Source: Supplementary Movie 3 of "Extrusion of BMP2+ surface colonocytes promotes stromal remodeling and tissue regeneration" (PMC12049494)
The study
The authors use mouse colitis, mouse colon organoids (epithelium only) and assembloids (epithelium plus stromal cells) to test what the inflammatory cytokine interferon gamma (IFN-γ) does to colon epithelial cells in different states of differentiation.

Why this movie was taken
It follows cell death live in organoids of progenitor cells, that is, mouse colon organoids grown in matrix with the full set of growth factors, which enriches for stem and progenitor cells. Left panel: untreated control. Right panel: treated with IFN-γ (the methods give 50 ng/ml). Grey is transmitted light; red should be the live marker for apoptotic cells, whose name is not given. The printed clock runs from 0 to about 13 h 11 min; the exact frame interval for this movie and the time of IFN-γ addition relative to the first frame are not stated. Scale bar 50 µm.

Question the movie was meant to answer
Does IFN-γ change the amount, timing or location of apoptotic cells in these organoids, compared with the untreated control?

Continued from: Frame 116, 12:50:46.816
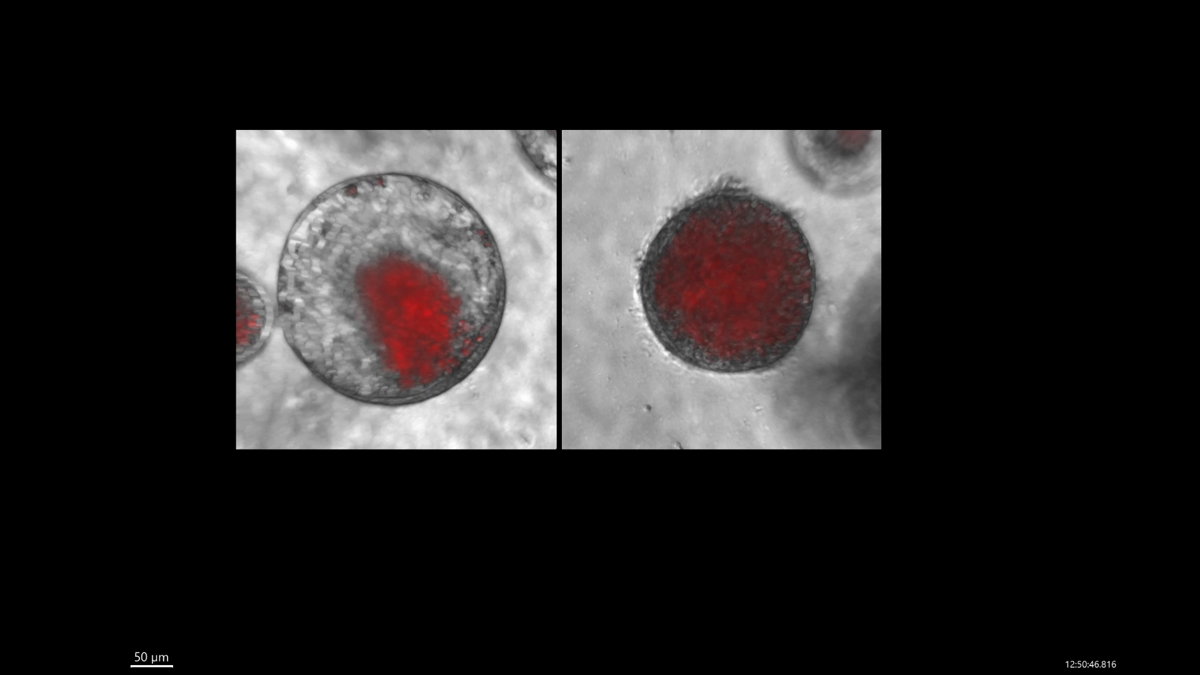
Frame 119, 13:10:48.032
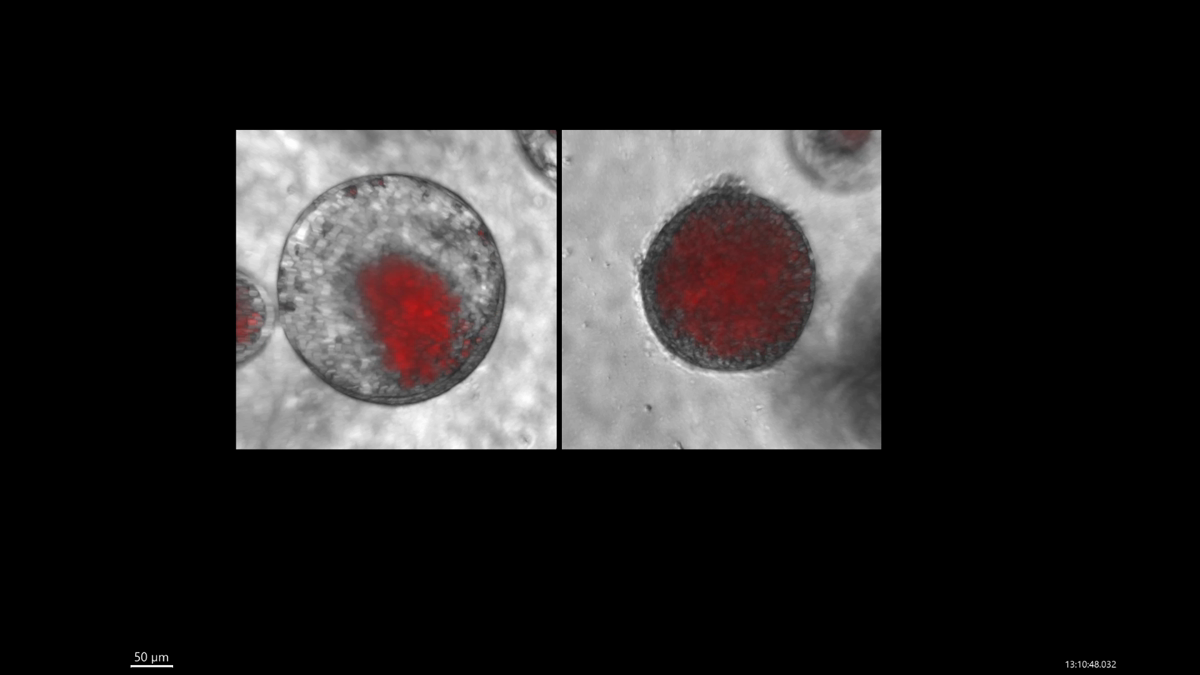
Both epithelia end the movie essentially in steady state, with no new wave of death in these last 20 minutes. The control's wall holds where it meets its neighbour: the slight flattening gets no deeper, while the compact dark clump inside it persists without clear marker and projects a little further into the lumen. This fits slow extrusion or local contraction, and the missing marker leaves open whether its cells are dying at all. Diameter is unchanged within 1%, so the epithelium as a whole still holds its fluid. The main dead mass keeps its place, and the discrete marker-positive bodies beside it do not multiply.

The IFN-γ-treated epithelium remains a closed shell, with dead material still filling most of its profile and a frayed tuft outside. It neither re-inflates nor shrinks measurably. Any surviving progenitors have therefore not visibly rebuilt a lumen by about 13 hours; whether they could do so later, or after IFN-γ removal, cannot be told here.

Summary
Colon progenitors form a sealed epithelium that pumps fluid into a lumen and sheds dying cells. Untreated, that system held: the cyst swelled by about a fifth in diameter, mostly by 3:30, levelled off, then drew in by about 2% after 9:30 but stayed closed to 13:10. Its dead cells formed one compact marker-positive mass, visible at the wall by about 1:30 and lying mainly in the lumen by 3:30–4:30, plus a few scattered spots.

The IFN-γ-treated cyst also swelled at first. Its marked sector brightened, grew rounded cells at one end from about 1:40, became lumpy along most of its length by 2:30, and the cyst began losing volume between 3:00 and 3:10. By 6:10 marked material filled more than half of the profile and shrinkage had nearly stopped; by 7:50 the last clear lumen was gone. A closed, marker-poor shell remained, without re-inflating, while the marker dimmed. It ended about a fifth narrower than at the start, roughly half the volume. Mass inward shedding with a partly resealed leak is the likeliest account, though tight junctions, fluid flow and survival of the shell were not measured.

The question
Partly. In this pair, apoptosis is more extensive with IFN-γ: at 6:10 and 11:10 marker covers about 60–70% of the treated profile but about a quarter of the control's. Timing differs less in onset than in course: both cysts carry faint marker at 0:00 and the control forms discrete bright spots first. The treated cyst's total signal overtakes between 2:40 and 3:20, peaks near 5:20 at almost twice the control's, then falls by about 40%, while the control's stays level. Both deaths begin in a wall sector and move into the lumen, but only the treated one comes to fill it. One main cyst per condition, different starting sizes, unknown dosing time, marked neighbours in both panels and a limited view in depth prevent a causal or quantitative conclusion. The paper's companion movies of progenitor cysts, without a death marker, agree in direction but not in pace: one treated cyst collects luminal debris yet keeps an open lumen over 23 hours, and another fills slowly over about a day. Fast deflation is therefore not a uniform response.

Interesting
Death precedes deflation. The treated cyst keeps its volume, and even gains a little, for more than an hour after rounded, marked cells appear, so leakage may follow the death rather than cause it. I am fairly sure of the order, but not of the mechanism. Fluorescent dextran in the medium, with and without a caspase inhibitor, would test it.

Death starts in a contiguous sector. In both cysts the faint arc at 0:00 coincides with the later main death site, perhaps because neighbours share a state or pass on a death signal; the gradual spread of rounding along the treated arc suits either. Uneven dye access or illumination could contribute. I am fairly sure of the match, but unsure of the cause. Three-dimensional imaging with clonal labels and a STAT1 reporter would help.

A marker-poor shell persists without re-inflating. It may contain surviving progenitors that cannot secrete or seal, or late-dead cells that have lost marker. In other work, some mouse intestinal organoids survive IFN-γ and grow larger, and low doses favour stem-cell proliferation over death [PMC11697299], so survival is plausible, but my confidence in it here is low. Viability dye, stem-cell markers, IFN-γ washout, replating, and a forskolin swelling test could separate these.

